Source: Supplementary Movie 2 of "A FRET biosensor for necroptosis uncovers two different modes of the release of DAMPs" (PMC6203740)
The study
The authors built SMART, a FRET biosensor made of a fragment of mouse MLKL between ECFP (donor) and YPet (acceptor), meant to report MLKL activation by the kinase RIPK3 in living cells. They film it under different treatments to test what it responds to.

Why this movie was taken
It is one of a set comparing treatments in L929 mouse fibrosarcoma cells stably expressing SMART. These cells get TNF plus the caspase inhibitor zVAD, a mix used to induce necroptosis, together with GSK'872, a RIPK3 inhibitor. Left panel: SMART FRET/CFP ratio in pseudocolour (the colour scale is not shown in the movie; the paper does not state the colour order in words). Right panel: DIC merged with SYTOX Orange, displayed in cyan, a nucleic acid dye that enters cells whose membrane has become permeable. Widefield DeltaVision microscope, 60x oil lens, 37 °C. The printed clock runs from 10 to 150 min, probably from stimulation, though this is not stated. Scale bar 20 µm.

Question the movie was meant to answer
With the RIPK3 inhibitor present, do the SMART ratio, cell shape or SYTOX staining change over time, and if so in which cells?

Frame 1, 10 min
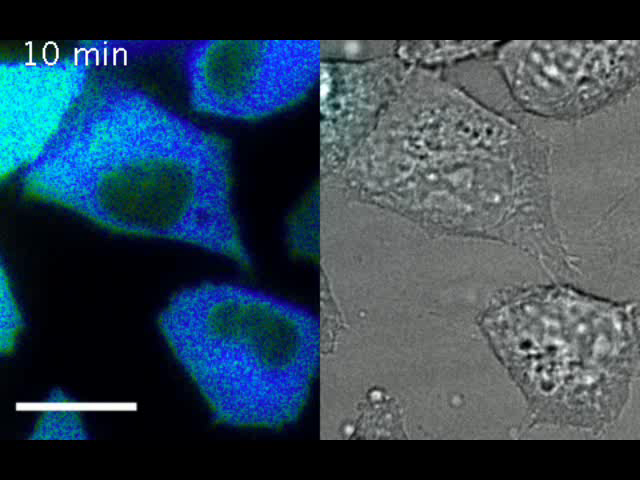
These L929 fibrosarcoma cells are being pushed toward necroptosis while its key kinase is blocked. From other work, TNF binding to TNFR1 engages RIPK1, and with caspase-8 held off by zVAD, RIPK1 and RIPK3 assemble into a necrosome. RIPK3 then phosphorylates MLKL, which oligomerises, moves to the plasma membrane and breaches it, so the cell swells and SYTOX can reach its nucleic acids. GSK'872 inhibits RIPK3's kinase activity, so the test is whether SMART, and the cells, stay quiet when the death signal arrives but this step is blocked.

At 10 min most cells look intact. The central cell is spread and ends in a taper with thin fibres, either filopodia or retraction fibres, its neighbours keep sharp borders and granular cytoplasm, and none of them shows SYTOX-stained nuclei. SMART fills their cytoplasm at a broadly similar ratio and is sparse in the nuclei, where the weak signal makes the ratio unreliable.

The cell at the upper-left edge differs: its ratio display is distinct and brighter, and it carries a faint tint in the SYTOX channel. A much weaker tint follows the sensor in the other cells too, which points to sensor bleed-through, though early leakage of this one cell is not excluded. Since it already differs at the start, only later change can be read as a response.

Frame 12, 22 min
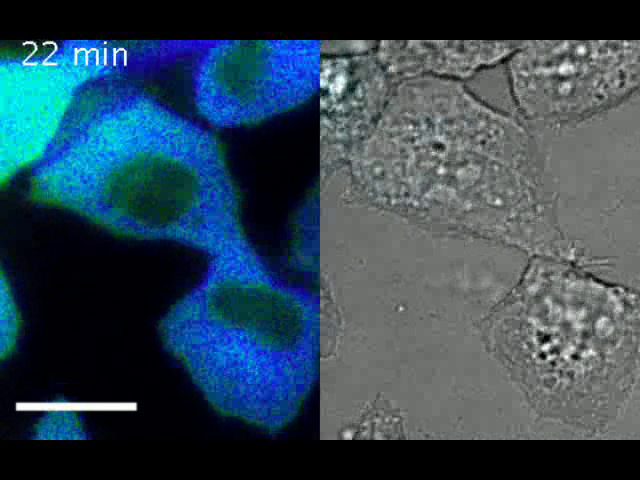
The cells are still moving actively under the death stimulus, rather than swelling. The central cell pushes its tapered end toward the cell below, touches it by about 18 min, and broadens the contact by 22 min. This is probably actin-driven protrusion, which needs ATP and an intact membrane. The sensor signal now looks continuous between the two, but the DIC border persists, so contact or overlap is more likely than fusion. Because this end advances, its fine fibres are better read as filopodia-like protrusions than as retraction fibres.

SMART's ratio shifts slightly in the central cell, and by a similar small amount in its neighbours, so it is not a response of one cell and is too small to call MLKL activation; bleaching or focus could contribute. No nucleus takes up SYTOX. The upper-left cell's faint tint weakens by roughly a third while its sensor signal stays strong, the opposite of a cell filling with dye. Early quiet says little about RIPK3 yet, because necroptosis may simply need longer: in the companion TNF plus zVAD movie without the inhibitor, the cell followed does not begin its ratio climb until about 86 min.

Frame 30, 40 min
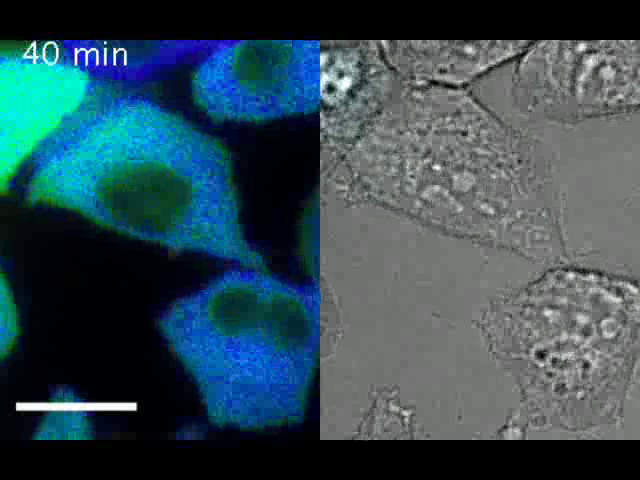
The cells keep remodelling their edges, with no sign of membrane rupture. The central cell draws back the broad end it had pressed against the cell below: the contact narrows from about 28 min, and by 40 min only a thin tip reaches the neighbour. The two cytoplasms part cleanly, which supports contact or overlap rather than fusion. Retraction like this is probably actomyosin-driven, part of ordinary fibroblast motility. In the lower cell, the sensor-poor nuclear region again shows the two lobes it had at 10 min, after looking like one elongated outline at 22-26 min, so it may be binucleate or have a folded nucleus turning in and out of view; division is not evident.

SMART's ratio keeps drifting, and in every sensor-bearing cell in view: the central cell on both its sides, the lower, upper-right and upper-left cells, and those at the left and bottom edges. The drift is gradual and has no swelling with it. It runs in the direction SMART takes in the companion TNF plus zVAD movie without inhibitor, but is no larger than that movie's cell wanders before it responds. Weak residual MLKL activation is possible, but a shift shared by all cells more likely comes from bleaching or focus drift. No nucleus becomes SYTOX-positive, and the upper-left cell's tint is fainter than at the start, with no rounding up or swelling.

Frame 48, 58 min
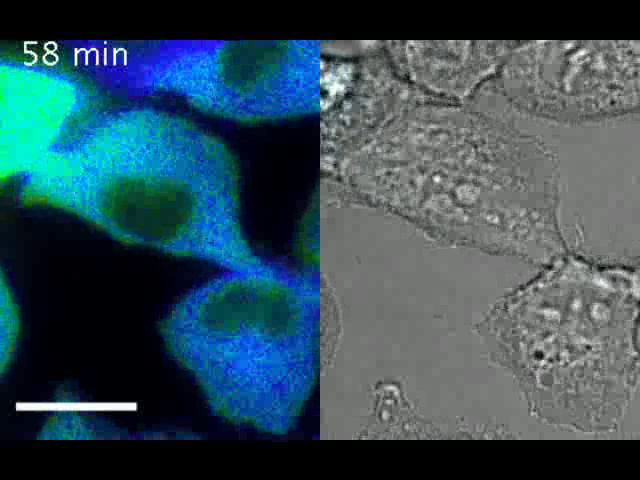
The cells stay motile and keep renewing contacts about an hour into the movie, with no sign that the necroptotic pathway is reaching the membrane. The central cell reverses its earlier withdrawal: its narrow tip advances again by 46-48 min and stays against the cell below. Meanwhile the upper-left cell draws back part of its edge but presses another part against the central cell by 58 min, and the upper-right neighbour spreads toward them. This is probably ordinary actin-driven protrusion and actomyosin contraction, and cell outlines show no ballooning.

SMART's ratio levels off across the field after about 45-50 min; the side-to-side gradient in the central cell persists. A plateau weakens the residual-activation idea, since the companion cell without the inhibitor, once it starts, runs through the whole display within about 12 min. Quiet at 58 min is still not a test of GSK'872, because that cell only starts at about 86 min. No new nucleus takes up SYTOX, and the upper-left cell's tint does not spread. In the lower cell, the two nuclear lobes close into one broad profile, consistent with a folded nucleus or two overlapping nuclei changing orientation, not division.

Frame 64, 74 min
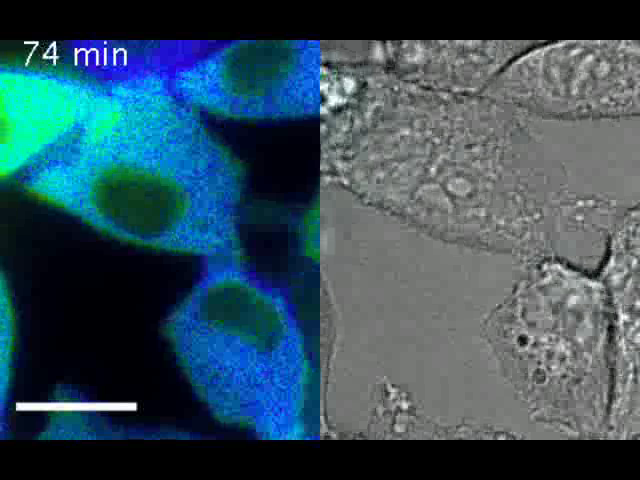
The cells are crowding together and extending new sheets of membrane, work that needs intact, energised cytoplasm, so nothing points to membrane rupture at 74 min. A cell at the right edge sends a thin, sensor-poor lamella into the gap beside the central cell from about 66 min. It reaches the central cell by 68-70 min, and by 74 min part of the sheet has thinned or drawn back. The same cell, or one beside it, now abuts the lower cell, which narrows, probably by contracting or being pushed. The central cell widens its bridge to the lower cell and closes the gap with its upper neighbours.

SMART shows no cell-wide ratio change. A strong patch appears in the central cell only where the upper-left cell spreads against it, so overlap or stray light probably explains part of the central cell's gradient. The lower cell's nuclear region becomes one oblique, bean-shaped outline, which a single indented nucleus or two overlapping nuclei could give as they turn. No nucleus gains SYTOX, and no cell balloons.

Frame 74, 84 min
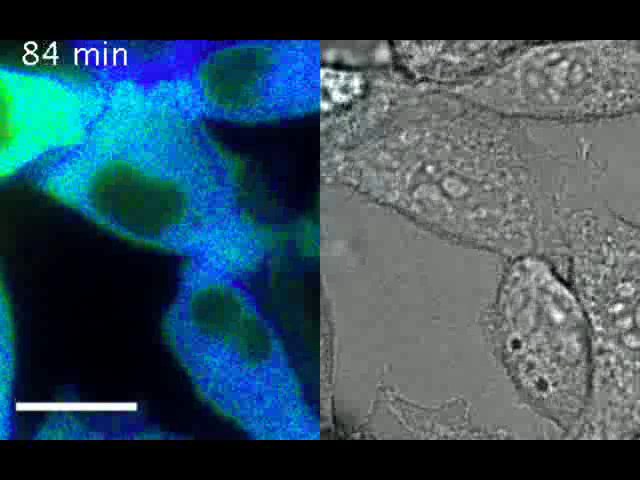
The cells keep trading territory at their edges rather than failing at the membrane at 84 min. From about 76 min the central cell spreads its lower end into a broad foot, which reaches between the lower cell and the right-hand cell. The right-hand cell spreads out, and its thick, steep border beside the central cell flattens. The lower cell narrows into a compact oval, probably contracting or squeezed by its neighbours; it does not balloon. A cell at the bottom also extends a thin ruffled sheet, probably by actin assembly.

SMART stays broadly steady in the central and lower cells. The strong patch beside the upper-left cell fades as a border reappears between them by 82-84 min, which favours overlap over MLKL activation. No nucleus gains SYTOX. The lower cell's nuclear region shows two lobes again, joined by a shallow waist, so one indented nucleus and two overlapping nuclei both remain possible.

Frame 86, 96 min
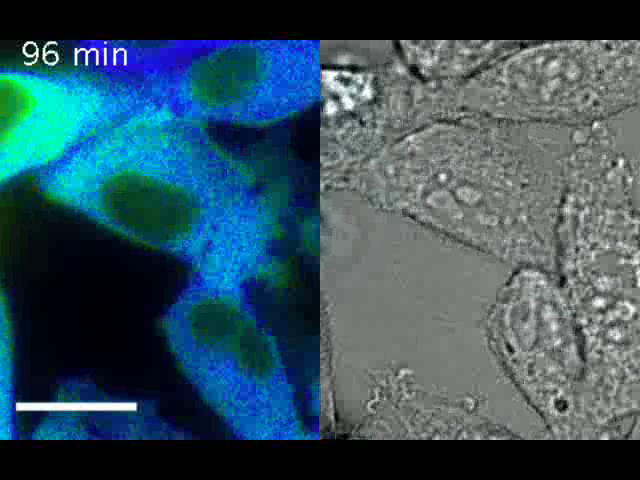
The cells keep migrating, so TNF plus zVAD still shows no sign of breaching their membranes by 96 min. The right-hand cell pushes beside the central cell: folded ruffles rise at its front from 86-88 min, a rounded lobe advances by 90 min, and granular cytoplasm fills in behind as it nears the upper neighbour by 96 min. Actin assembly probably drives the front, with organelles following. Small round bulges at its tip could be ruffles or local blebs, but the cell does not balloon.

The central cell draws its upper edge away from its neighbours, exposing a curved border, while its lower foot still touches the lower cell. The bottom cell's thin sheet repeatedly folds and re-extends, as in ordinary ruffling.

SMART shows no sustained cell-wide change, and the central cell's strong patch weakens further as its border with the upper-left cell clears. No new SYTOX-positive nucleus appears. This quiet now means more: in the companion movie without GSK'872, the ratio of the cell followed climbs steeply from about 86 min and is near the end of the display by 98 min. The contrast fits an effective RIPK3 block, though only a few cells are compared.

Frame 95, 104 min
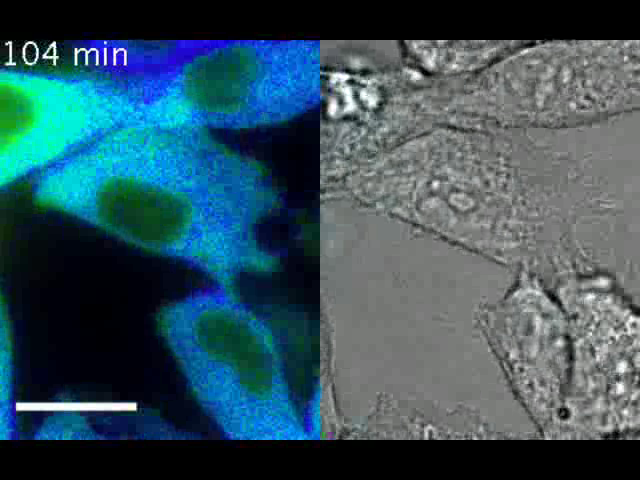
The right-hand cell abruptly gives up the ground it had just gained, more like a contractile collapse of its front than death. Its tip narrows through 100 min, then most of the sheet withdraws by 102 min. By 104 min the cell is heaped in a thick, granular mound beside the lower cell, with fine streaks on the cleared substrate that are probably retraction fibres. Actomyosin tension pulling against failing adhesions would explain this speed. Early rounding remains possible, but the cell shows no clear ballooning and no SYTOX-positive nucleus.

The central cell's freed side becomes scalloped, and its foot shrinks to a thin bridge to the lower cell. Between the upper-left and upper-right cells, a sensor-rich process fills in, probably from the upper-left cell.

SMART brightens slightly in the central and lower cells by 104 min, but no more than it has fluctuated before. The right-hand cell carries too little sensor for SMART to report on it. The lower cell's nuclear lobes merge into one bean-shaped outline, which again fits either one indented nucleus or two that overlap.

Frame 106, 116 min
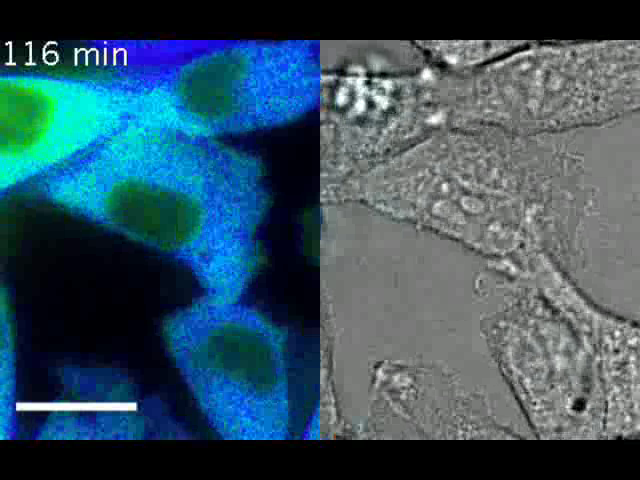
The right-hand cell recovers from its collapse, which argues against the early death-related rounding I left open. From 106 min the mound sends ridged processes past the lower cell to the central cell. By 112-116 min it has flattened, and a taut, concave border runs back from the new contact. Renewed actin protrusion probably built this arm, with fresh adhesion and contractile tension straightening its edge.

The central cell rethickens its thin bridge to the lower cell from 108 min. The lower cell broadens, and its bean-shaped nuclear region becomes a single oval, probably as the cell spreads and the nucleus turns. The bottom cell raises a narrow spike by 108-110 min, then folds it back into a ruffling sheet.

SMART's slight brightening in the central and lower cells reverses, so it was not the start of sustained MLKL activation. Small rounded bulges at the contacts could be ruffles or blebs, but no cell balloons and no nucleus gains SYTOX. The upper-left cell's nucleus moves further into view without a new SYTOX rise.

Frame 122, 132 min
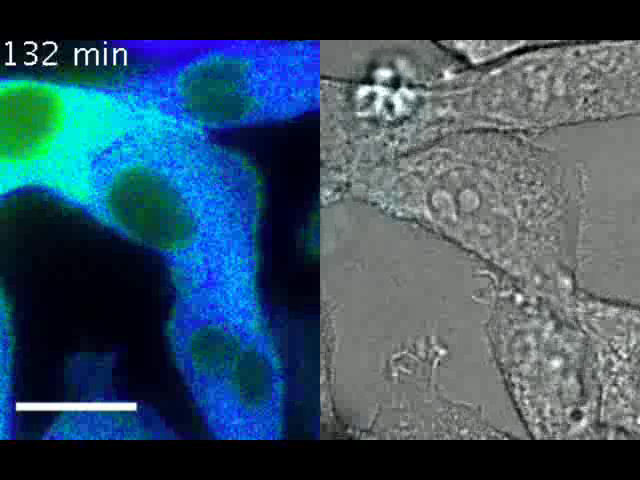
The cells go on spreading and exchanging contacts, so the path to membrane rupture still appears blocked at 132 min; in the companion movie without GSK'872, the cell followed swells and ruptures at about 124-126 min and its nucleus stains with SYTOX from 126-128 min. From 118 min the central cell rebuilds its thin bridge into a broad trunk, which lies against or over the lower cell by 126-128 min. Its scalloped free side smooths into a thin sheet with a straight margin, probably as actin-driven spreading and new adhesion replace local ruffling. Its nucleus starts to rotate at about 126 min and has turned roughly 35 degrees by 132 min, carrying its nucleoli with it, probably under cytoskeletal pulling. The right-hand cell's arm draws back or flattens as the trunk fills in, and the bottom cell pushes out another folded ruffle.

The upper-left cell advances over the central cell's tapered side, closing the gap between them by 132 min. Its strong sensor signal and faint SYTOX-channel tint advance together, and the tint is no stronger over its nucleus than over its cytoplasm, which favours bleed-through. A very faint tint returns over the lower cell's nuclear region, only to about its level at 10 min. SMART drifts only slightly in the central cell, and no nucleus stains.

The lower cell's nuclear region separates from 124 min into two ovals joined at a shallow waist, without mitotic rounding; one indented nucleus or two overlapping nuclei remain possible.

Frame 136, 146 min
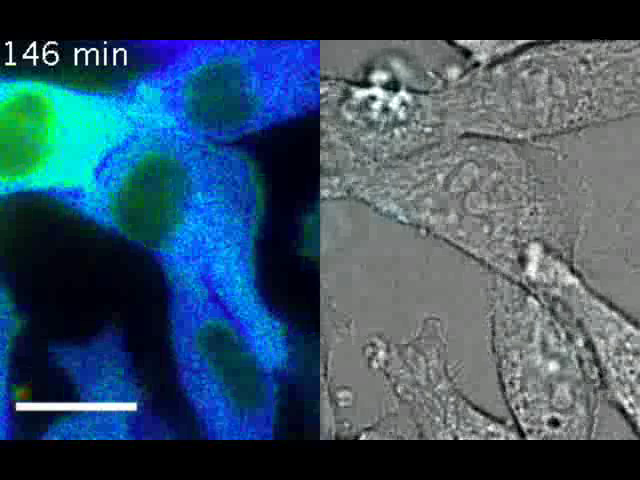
The cells are still reshaping with their membranes apparently intact, so the block on necroptotic rupture seems to hold to 146 min. The central cell narrows its trunk into a tapered process along the lower cell. From 136 min a sensor-poor cleft opens between them and lengthens by 140-144 min, again supporting contact or overlap rather than fusion. Its nucleus, after pausing at 132-136 min, resumes its rotation and passes upright at about 144 min, probably pulled by the cytoskeleton as the cell changes shape. The right-hand cell draws its edge into a thick, straight border by 144-146 min, consistent with contractile tension, while the bottom cell advances a ruffled protrusion.

SMART shows no sustained cell-wide change. The bottom cell's protrusion ends in a bright round body at 142 min; at 144 min a tiny spot at the high end of the ratio display appears at almost the same place, over a small round body now lying beside the cell. The body was probably shed by the protrusion, or is debris it touched; either is likelier than MLKL activation, since the cell beside it keeps its ratio. No nucleus stains with SYTOX, and the upper-left cell's tint remains without ballooning.

The lower cell's two nuclear ovals merge into one elongated region, so one nucleus versus two remains unresolved.

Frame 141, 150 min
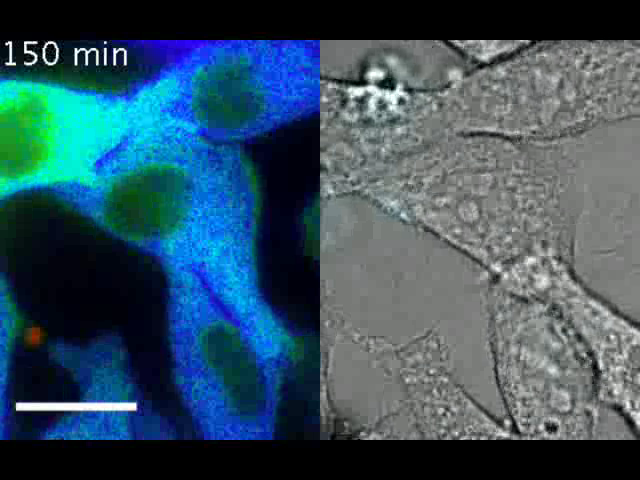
The cells end the movie still motile, with no sign of necroptotic rupture at 150 min. The central cell's nucleus keeps rotating in the same direction, from just past upright at 146 min to an oblique tilt about 35 degrees further on at 150 min. Its nucleoli move round with it, so it is a true rotation rather than a change of outline, probably driven by cytoskeletal pulling. The right-hand cell drives a ridge past the top of the lower cell by 148 min, which fills with granular cytoplasm by 150 min. The bottom cell folds its protrusion into a granular knot, then spreads a thin sheet again.

The upper-left cell extends its sensor-rich process between its neighbours, shortening the cleft that separates it from the central cell; overlap may explain the local SMART increase there. The central cell also brightens slightly elsewhere, but within its earlier fluctuations. The extreme-ratio spot shifts along with the small round body through 148 min, then jumps several micrometres by 150 min, supporting a loose fragment.

No nucleus stains with SYTOX and no cell balloons. In the companion movie without GSK'872, the cell followed is swollen with a strongly stained nucleus by this time, so the contrast fits RIPK3 inhibition preventing MLKL activation.

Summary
TNF plus zVAD pushes L929 cells toward necroptosis: from other work, RIPK1 and RIPK3 form a necrosome, RIPK3 phosphorylates MLKL, and MLKL permeabilises the plasma membrane, with SMART's FRET/CFP ratio rising as MLKL reaches the membrane (PMC6551708). GSK'872 blocks RIPK3's kinase activity, and these cells stay alive-looking and motile from 10 to 150 min. The central cell touches the lower cell by 18-22 min, withdraws by 40 min, and repeatedly rebuilds and narrows that contact. The right-hand cell sends a sheet into the gap from about 66 min, pushes forward by 96 min, collapses by 104 min, and spreads again by 112-116 min. Actin assembly and actomyosin contraction probably drive these cycles, which suggest that the cells keep their energy supply and membrane integrity. SMART's ratio drifts modestly in all sensor-bearing cells until about 45-50 min, then levels off; the upper-right cell is back near its starting value by 150 min, the others only partly or not. The upper-left cell stays distinct throughout, with strong sensor signal and a SYTOX-channel tint that is strongest at the start.

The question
Largely answered for these few cells. Cell shape changes continually, but as spreading, retraction and ruffling; no cell balloons (58, 96, 116, 150 min). No nucleus stains with SYTOX. The upper-left cell's tint fades early and is no stronger over its nucleus than its cytoplasm, so it is probably bleed-through; the lower cell's nuclear region regains a very faint tint late, only to its 10 min level. SMART drifts slightly upward in every cell at once (compare 10 with 40 min) and never climbs steeply. The companion TNF plus zVAD movie shows what a response looks like: the ratio of the cell followed climbs from about 86 min and crosses the whole display by about 100 min, the cell ruptures at 124-126 min, and its nucleus takes up SYTOX from 126-128 min. Nothing like this happens here, as expected if GSK'872 blocks RIPK3; the inhibitor also abolished the SMART rise in macrophages in other work (PMC9722793). In the companion TNF plus GSK'872 movie without zVAD, cells bleb and fragment from about 94 min, so TNF was signalling under this inhibitor. Limits remain: few cells are in view, display scales may differ between movies, one uninhibited neighbour still had a low ratio at 140 min, and later death would be missed.

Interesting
1. All sensor-bearing cells shift ratio together in the first 45-50 min yet remain intact. Weak MLKL engagement below the killing threshold is possible, but a shared, plateauing drift no larger than the uninhibited cell's own wandering before it responds makes bleaching or focus drift likelier. Quantify background-corrected single-cell ratios, with untreated cells and a non-responsive mutant sensor, and measure phospho-MLKL.

2. The right-hand cell loses its advanced front within about 6-8 min after 96 min, then re-spreads by 116 min. The reversal is well supported; contractile collapse after adhesion failure, or repulsion on contact, is a guess. Image F-actin, myosin and paxillin, inhibit ROCK, and compare isolated cells with touching ones.

3. The lower cell's nuclear region alternates between two lobes and one outline (two at 10, 50, 96 and 132 min, one at 116 and 150 min), and the waist between lobes never approaches cytoplasmic sensor signal. It may contain one indented nucleus or two that overlap; I cannot decide. Three-dimensional imaging with a live DNA dye and a lamin marker would distinguish them.

4. The central cell's nucleus rotates about 125 degrees in one direction between 124 and 150 min, carrying its nucleoli. Rotation is well supported; its motor is unknown. Inhibiting dynein or myosin II separately would test whether microtubule or actomyosin pulling drives it.

